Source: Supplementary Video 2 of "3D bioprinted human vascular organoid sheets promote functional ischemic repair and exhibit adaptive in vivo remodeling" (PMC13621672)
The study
The authors bioprint sheets of endothelial and smooth muscle cells made from human pluripotent stem cells in a GelMA-Matrigel gel, place them in nude mice whose femoral artery has been ligated (hindlimb ischemia), and study the limb and the grafted cells.

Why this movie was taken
It is live two-photon imaging of the graft region 28 days after transplantation; a companion movie covers day 14. The sheet was made from cells of the GFP-expressing human H1 line, so graft-derived cells are green. Texas Red-dextran (70 kDa), injected into the tail vein 5 min before imaging, labels circulating plasma red. The mouse is anaesthetised, with the hindlimb muscle surgically exposed. Single merged panel. Scale bar 40 µm. Frame interval is not given, and it is not stated whether successive frames are time points or depths.

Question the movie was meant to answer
Where are the green graft-derived cells relative to the red-labelled host circulation at this stage?

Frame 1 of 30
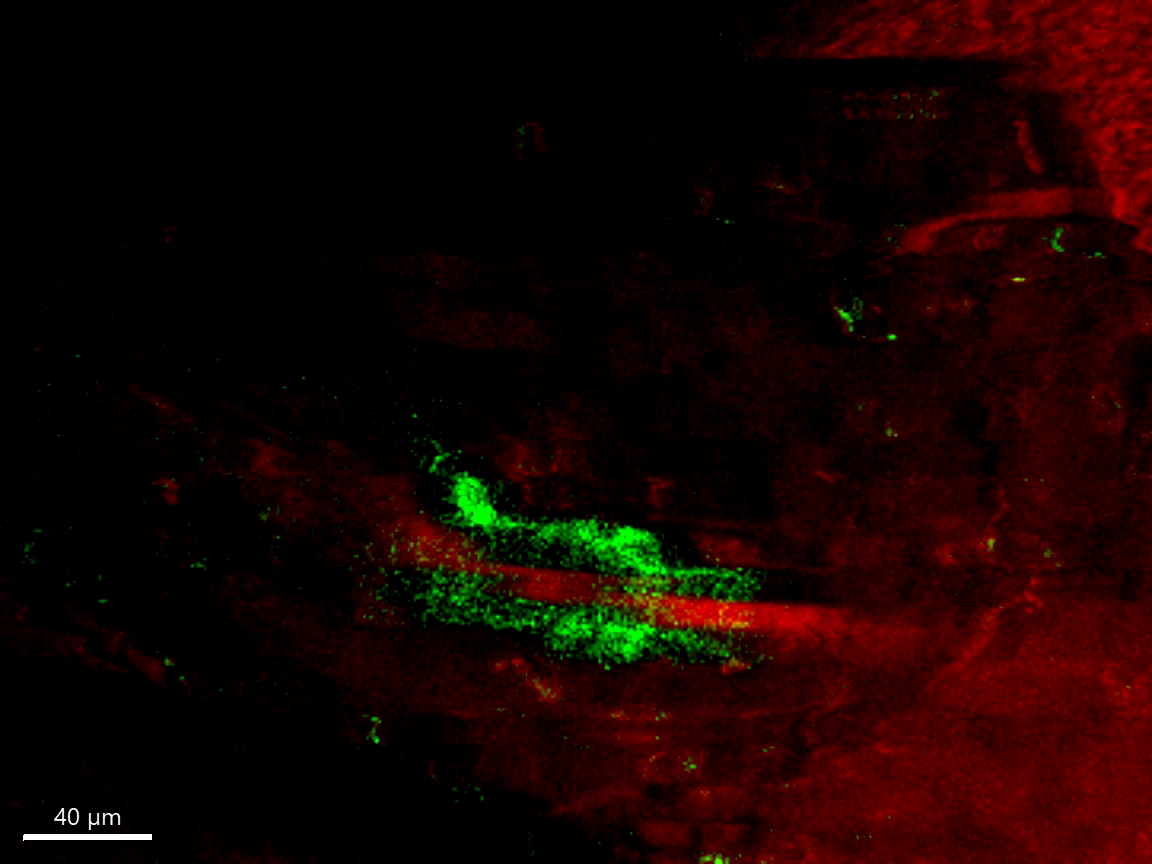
In this ischemic mouse muscle, grafted human cells sit beside a vessel that carries host plasma, 28 days after transplantation. The implanted sheet contained endothelial cells, which line lumens and form the barrier to plasma, and smooth muscle cells, which wrap and stabilise vessels from outside. GFP marks both types, so it reports human origin but not identity. The 70 kDa dextran entered by the tail vein, so a lumen that fills with it is connected to the mouse circulation; intact endothelium holds back most dextran of this size over a few minutes.

Here GFP-positive cells form two bands, together about 100 µm long, on either side of a dextran-filled channel roughly 10 µm wide. That is how a vessel wall looks in optical section, and GFP speckle over part of the lumen suggests that cells also lie above or below it. The bands are thick for endothelium alone, so they probably include mural or clustered perivascular cells. Another dextran-filled vessel nearby has almost no GFP along it and is probably purely host. The diffuse dextran-channel signal in surrounding tissue could be leakage, surgical spill or out-of-focus signal. The movie tests whether human cells enclose the perfused lumen or merely lie beside it; one plane cannot settle this.

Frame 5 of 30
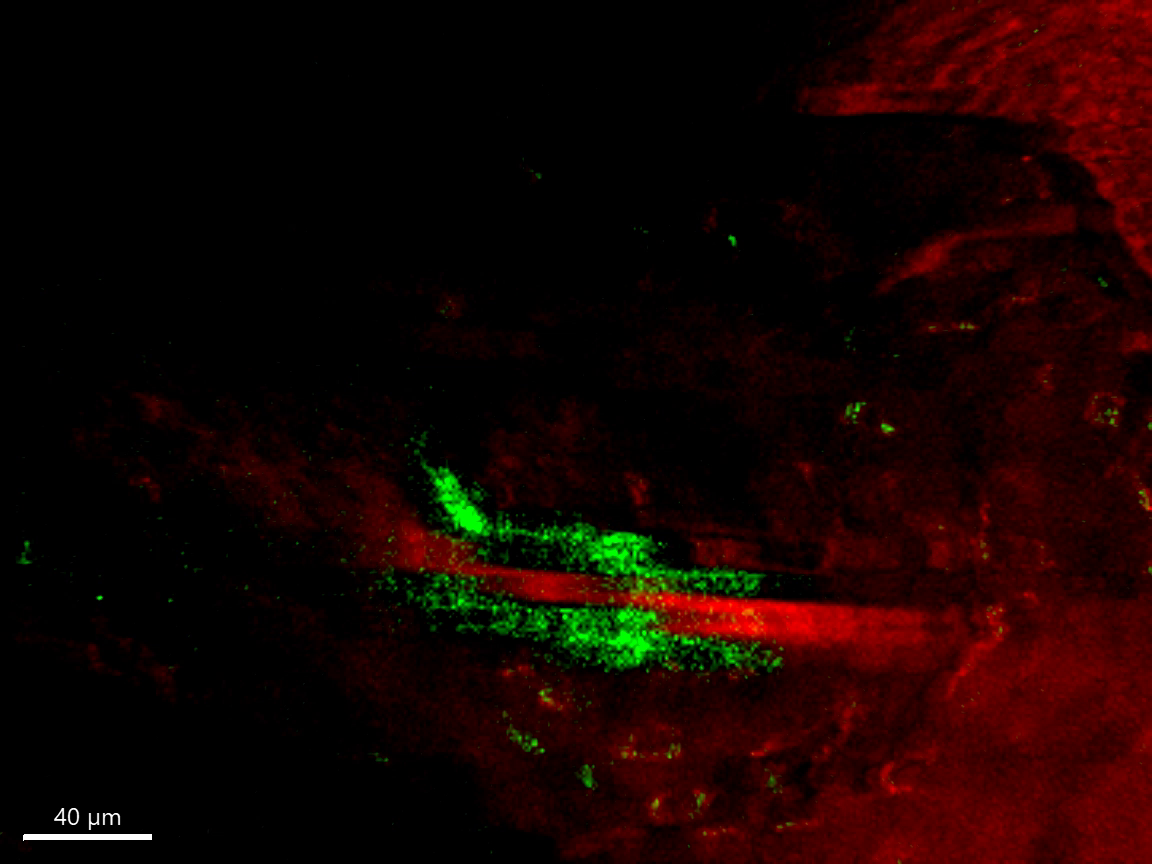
The human cells keep their place along the perfused vessel: through all five frames the two GFP bands flank the same dextran-filled lumen, with no sign that they migrate, divide or detach. Their thickest clusters sit opposite each other, and GFP speckle repeatedly bridges the lumen there. That is expected if cells wrap the vessel as a partial cuff, as mural cells do, though overlapping out-of-focus cells could look similar. Elsewhere, a dark strip a few micrometres wide separates one band from the plasma, so those cells may lie outside an unlabelled wall, perhaps host endothelium, rather than line the lumen; thin, dim human endothelium could also be missed.

From the second frame on, dextran traces the lumen about 25–30 µm further beyond the graft cells. Dextran also brightens along much of the lumen while the GFP speckle over it falls by about half. Those opposite changes suggest that the imaged plane settles deeper into the lumen and away from overlying human cells, which explains the longer vessel better than growth or new filling. The continuous channel nevertheless supports a vessel that runs on past the GFP-positive segment.

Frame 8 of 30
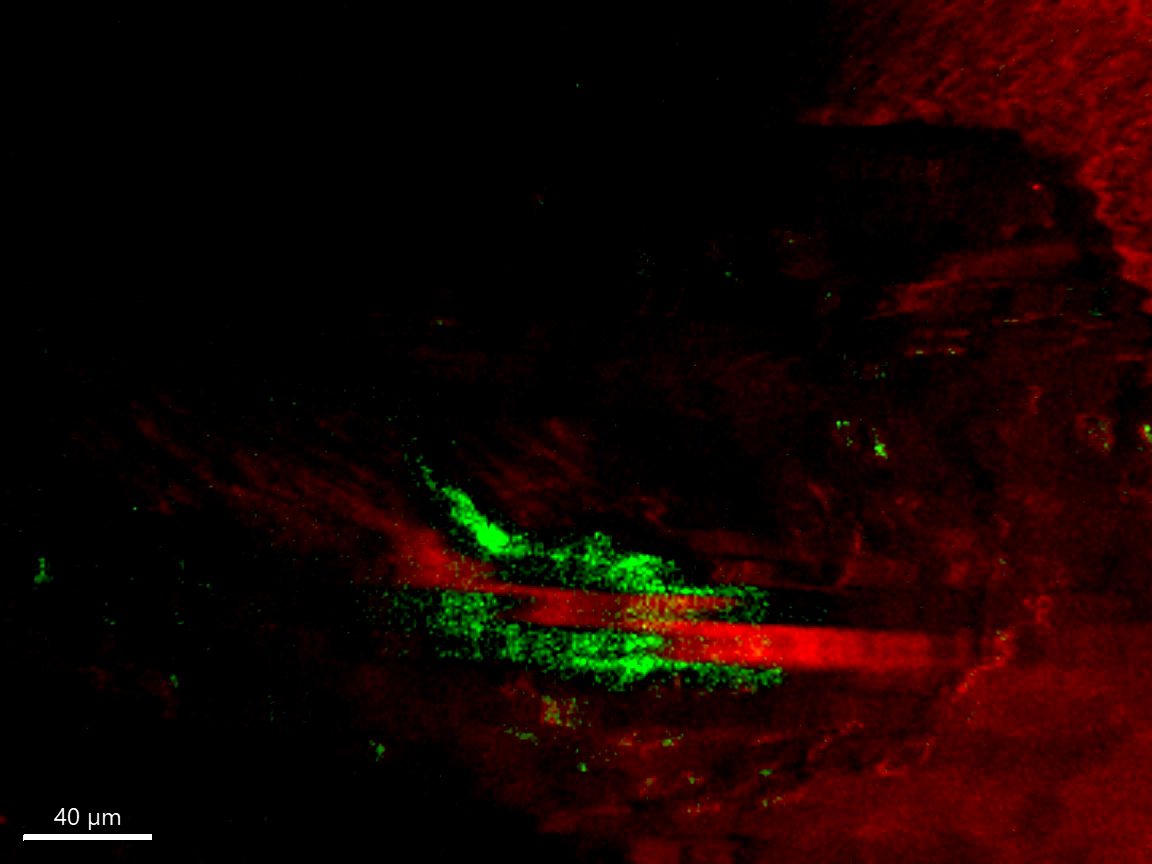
The graft cells and the vessel hold the same relationship while the living muscle moves beneath them, probably with breathing or the pulse. The lumen first appears as one continuous, tilted tube and looks broader, then narrower again, and now seems to split into two parallel dextran-filled strips. This is probably not branching or a second lumen: the strips meet at a sharp step along the scan direction and the GFP bands are displaced with them, as expected if tissue shifts while being scanned. The transient widening is likewise poor evidence for dilation.

Through this distortion, human cells still flank the lumen, and GFP speckle still crosses it near the thickest clusters even when the tube looks smooth, which strengthens the case for a partial cuff. The dark strip between graft cells and plasma varies, so my earlier suggestion of an unlabelled wall needs more caution. Dextran still fills the lumen along and beyond the graft segment, with no clear burst of leakage around it.

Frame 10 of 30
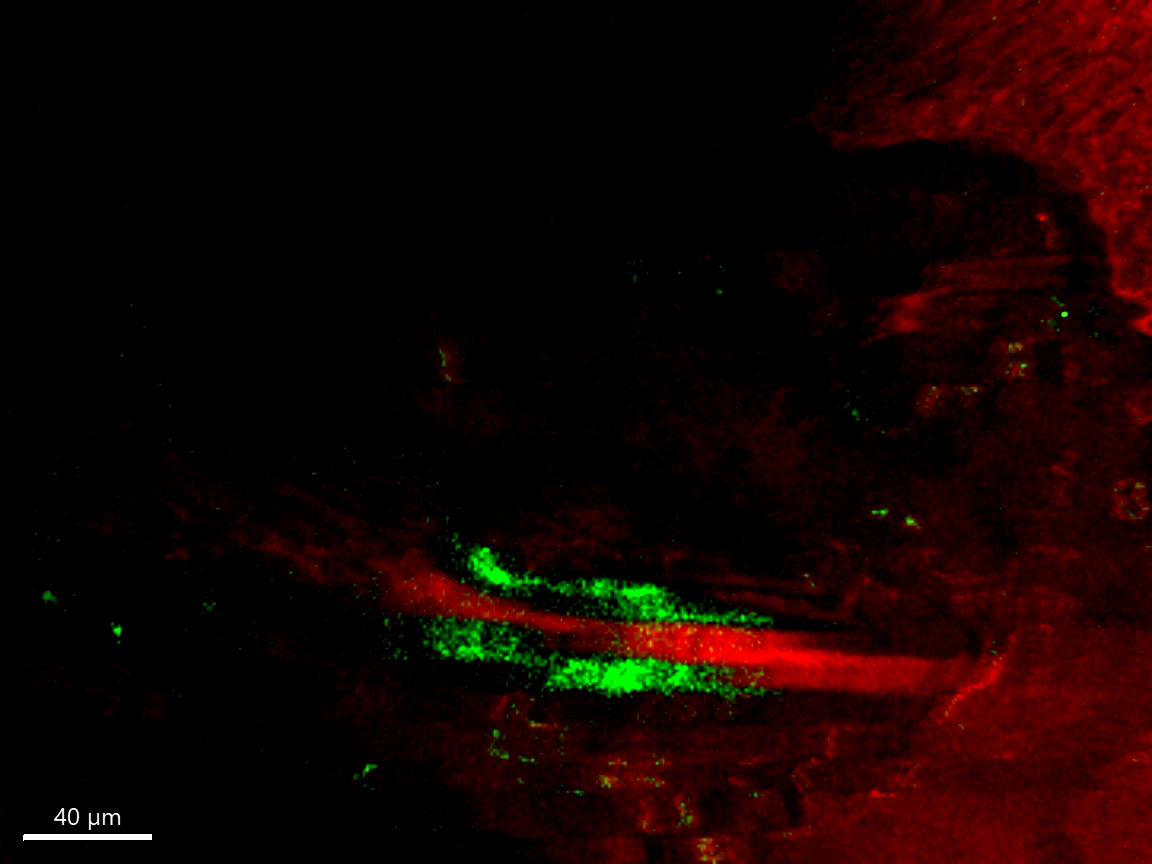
The perfused vessel is again a single tube, which supports reading its earlier split as muscle motion. Two parallel lumens or a new branch would not be expected to merge so cleanly while the graft cells on both sides rejoin in register. The vessel, graft cells and tissue edge then shift together by several micrometres, so the human cells move with the vessel as part of the same tissue.

The lumen narrows to about 5–6 µm midway along the graft segment in both later frames. Dextran is weaker just beside the thickest human-cell clusters, but no weaker than in the earlier frames, so this is a standing feature of the vessel rather than a new event. Human cells lying over the lumen may shade it there, or the vessel may run deeper or be slightly pinched; dextran beyond it means this is no evidence of blockage. The outlying tail of one GFP band shortens, more likely through changed depth than cell retraction.

GFP speckle still overlies the bright lumen, consistent with a partial cuff. About half of the scattered spots away from the vessel appear in both channels and may be autofluorescent. The rest show GFP alone and could be isolated graft cells or debris, so I leave them uncounted.

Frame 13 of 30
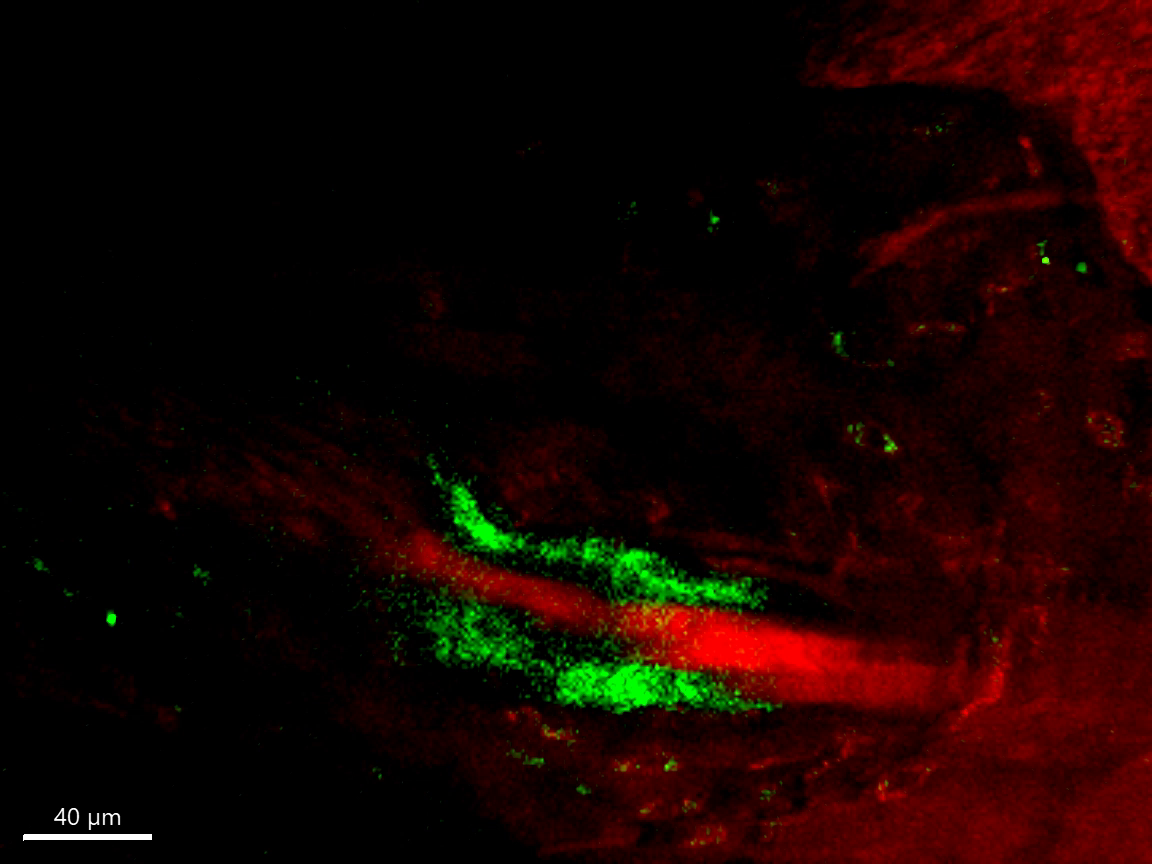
The human cells and perfused vessel keep their arrangement while the muscle moves. The GFP bands spread from roughly 28 to nearly 40 µm apart and the lumen looks broader, but this is probably not dilation. Spots well away from the vessel and the neighbouring vessel shift by about 20–25 µm over the same interval, and the distance between them and the graft also grows, so the tissue image is stretched as a whole. A distending vessel would mainly displace its immediate surroundings. The lumen also forks briefly and rejoins, as before.

The narrow middle segment widens along with the rest, as stretching would make it do, but it stays narrower than the brighter part and its dextran stays just as weak. A local narrowing or overlying cells therefore remain possible. The outlying GFP tail reappears, supporting changed depth or position over retraction. The bright part of the lumen now looks nearer 20 µm than my initial 10 µm, so its calibre remains uncertain. GFP speckle still crosses it. Dark gaps separate the bands from plasma along the dimmer half, favouring cells outside the wall there, whereas toward the brighter end GFP reaches close to plasma, so the cells could lie outside the wall or line it.

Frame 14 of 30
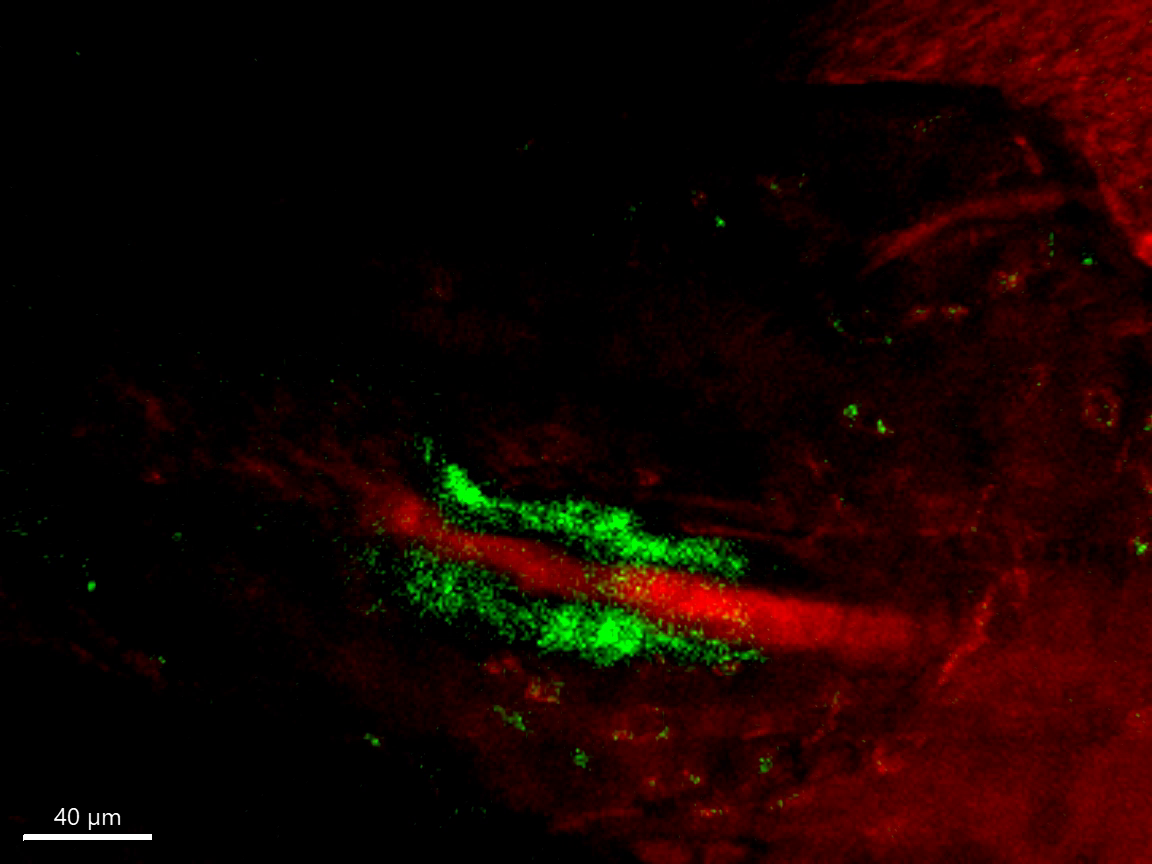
The muscle recoils, carrying the human cells and the perfused vessel back together, which supports reading the previous spread as tissue stretch rather than dilation. The graft segment shifts by about 12–17 µm, and spots in the muscle beside it move roughly 10 µm the same way, while the neighbouring vessel hardly moves. The GFP bands also draw slightly closer, from nearly 40 to about 34 µm apart. Vasoconstriction would not be expected to displace the surrounding tissue like this.

With the distortion reduced, the lumen is one smooth, tapering tube, filled with dextran throughout the graft segment and beyond. GFP speckle now overlies more of it, reaching almost to the end of the bands where dextran is brightest. This makes human cells above or below the lumen more plausible along much of the segment, as in a mural cuff, though a depth change could also reveal them. The dark gaps narrow beside the thickest cluster but persist elsewhere, so human endothelial lining remains unproven.

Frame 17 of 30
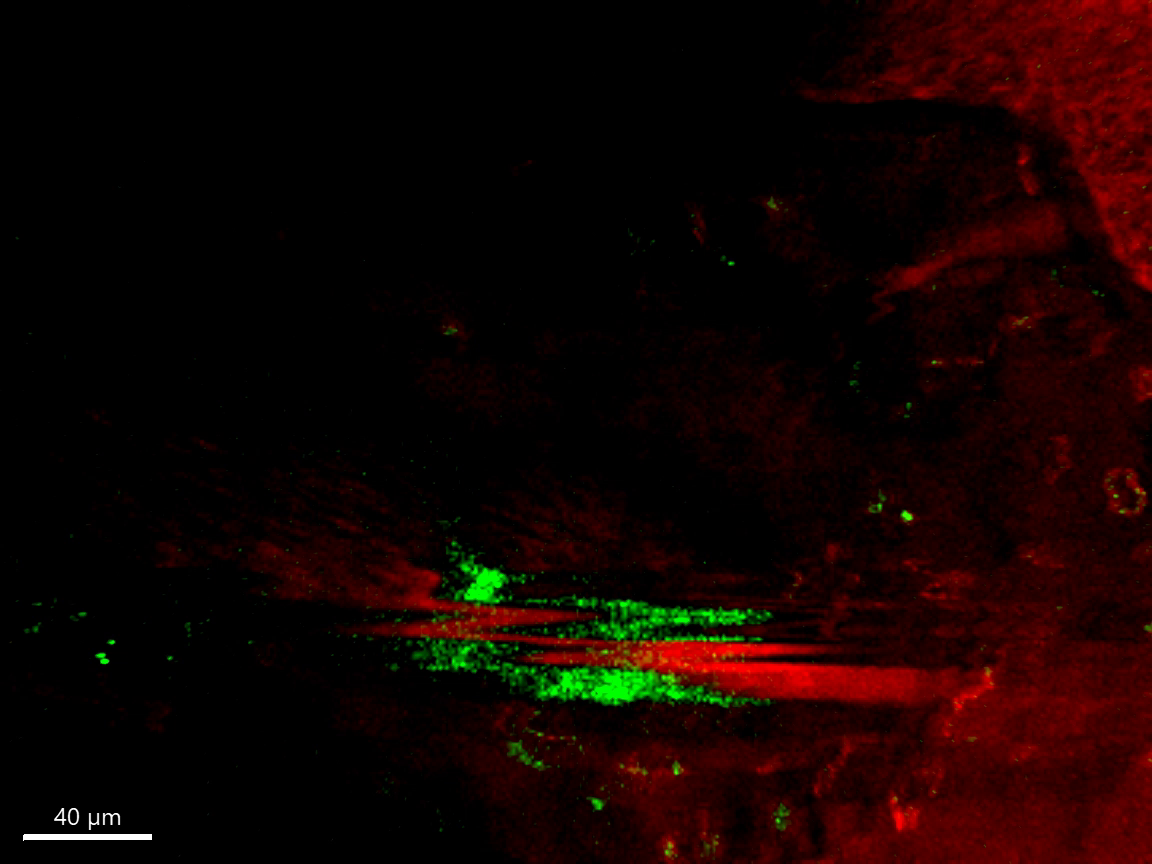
The grafted human cells and their perfused vessel are at first nearly still, then are jolted together as the muscle moves abruptly in the latest frame. Before the jolt, the lumen is one smooth, dextran-filled tube with GFP bands on both sides. It then breaks into three or four interleaved strips that are cut at the same levels as the bands, so tissue probably reversed direction several times while the scan crossed it. A breath, twitch or tremor could do this; without frame timing, I cannot tell which.

Surrounding tissue moves too: autofluorescent-looking spots between the two vessels shift nearly 30 µm, but those on the graft's other side only about 11–16 µm. This squeezes the vessel's image, so its closer bands and thin strips do not show constriction.

GFP speckle still overlies the bright lumen, fitting a partial cuff, but the distorted frame cannot show whether the dark gaps closed. Dextran still fills the vessel on both sides of the disruption, with no burst of leakage visible.

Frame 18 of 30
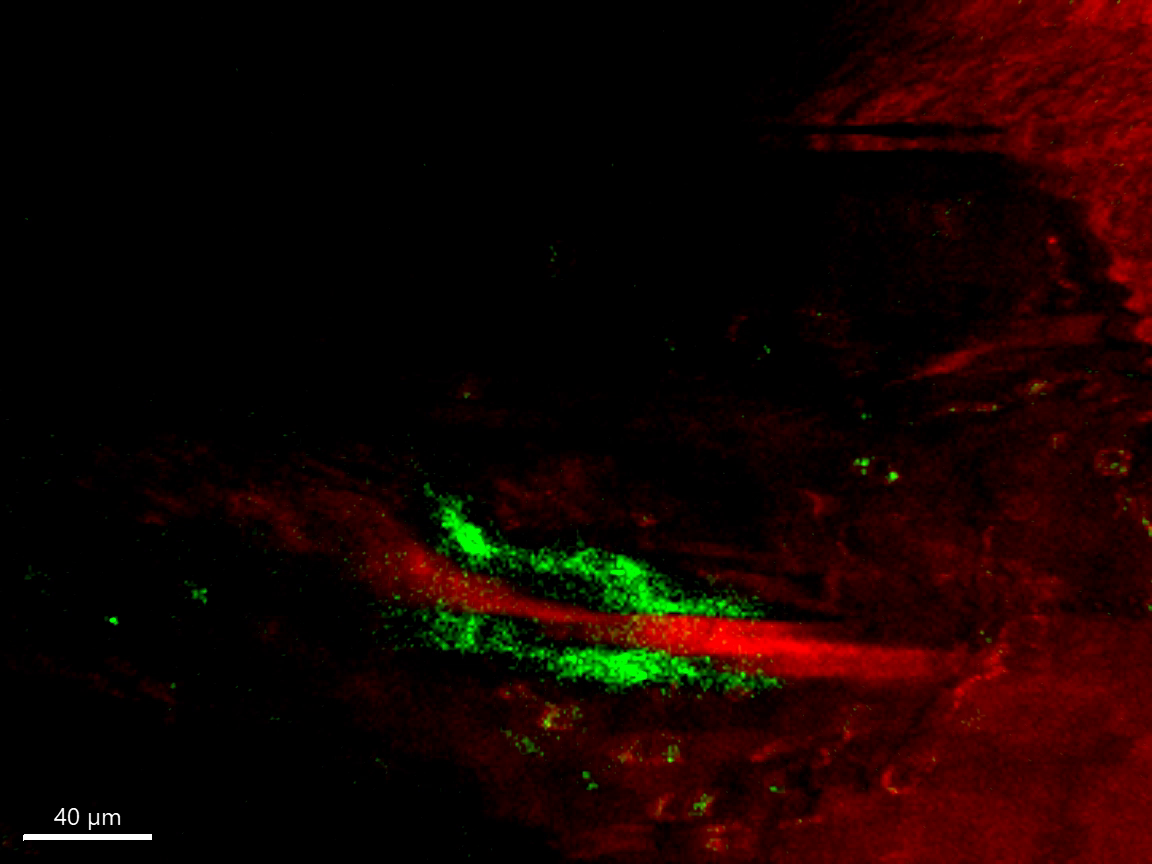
The vessel returns as one smooth, dextran-filled tube with human cells along both sides, so the strips in the previous frame were almost certainly muscle motion, not branching. Movement has not stopped: the neighbouring vessel shifts nearly 30 µm toward the graft while spots between the two move about 10–12 µm the opposite way, and the tissue edge now splits as the lumen did. Tissue probably moved during the earlier part of this scan and was steadier by the time it reached the graft.

The undistorted lumen shows what the previous frame could not. Near the thickest clusters and toward the brighter end, GFP bands nearly touch the plasma and speckle overlies it; toward the dimmer end, dark gaps of several micrometres persist. Human cells are thus closely apposed along part of the wall, perhaps as a patchy mural cuff, but contact cannot distinguish this from endothelial lining. With no evident dextran burst or graft-cell detachment, the vessel and its human cells appear to withstand the jolt.

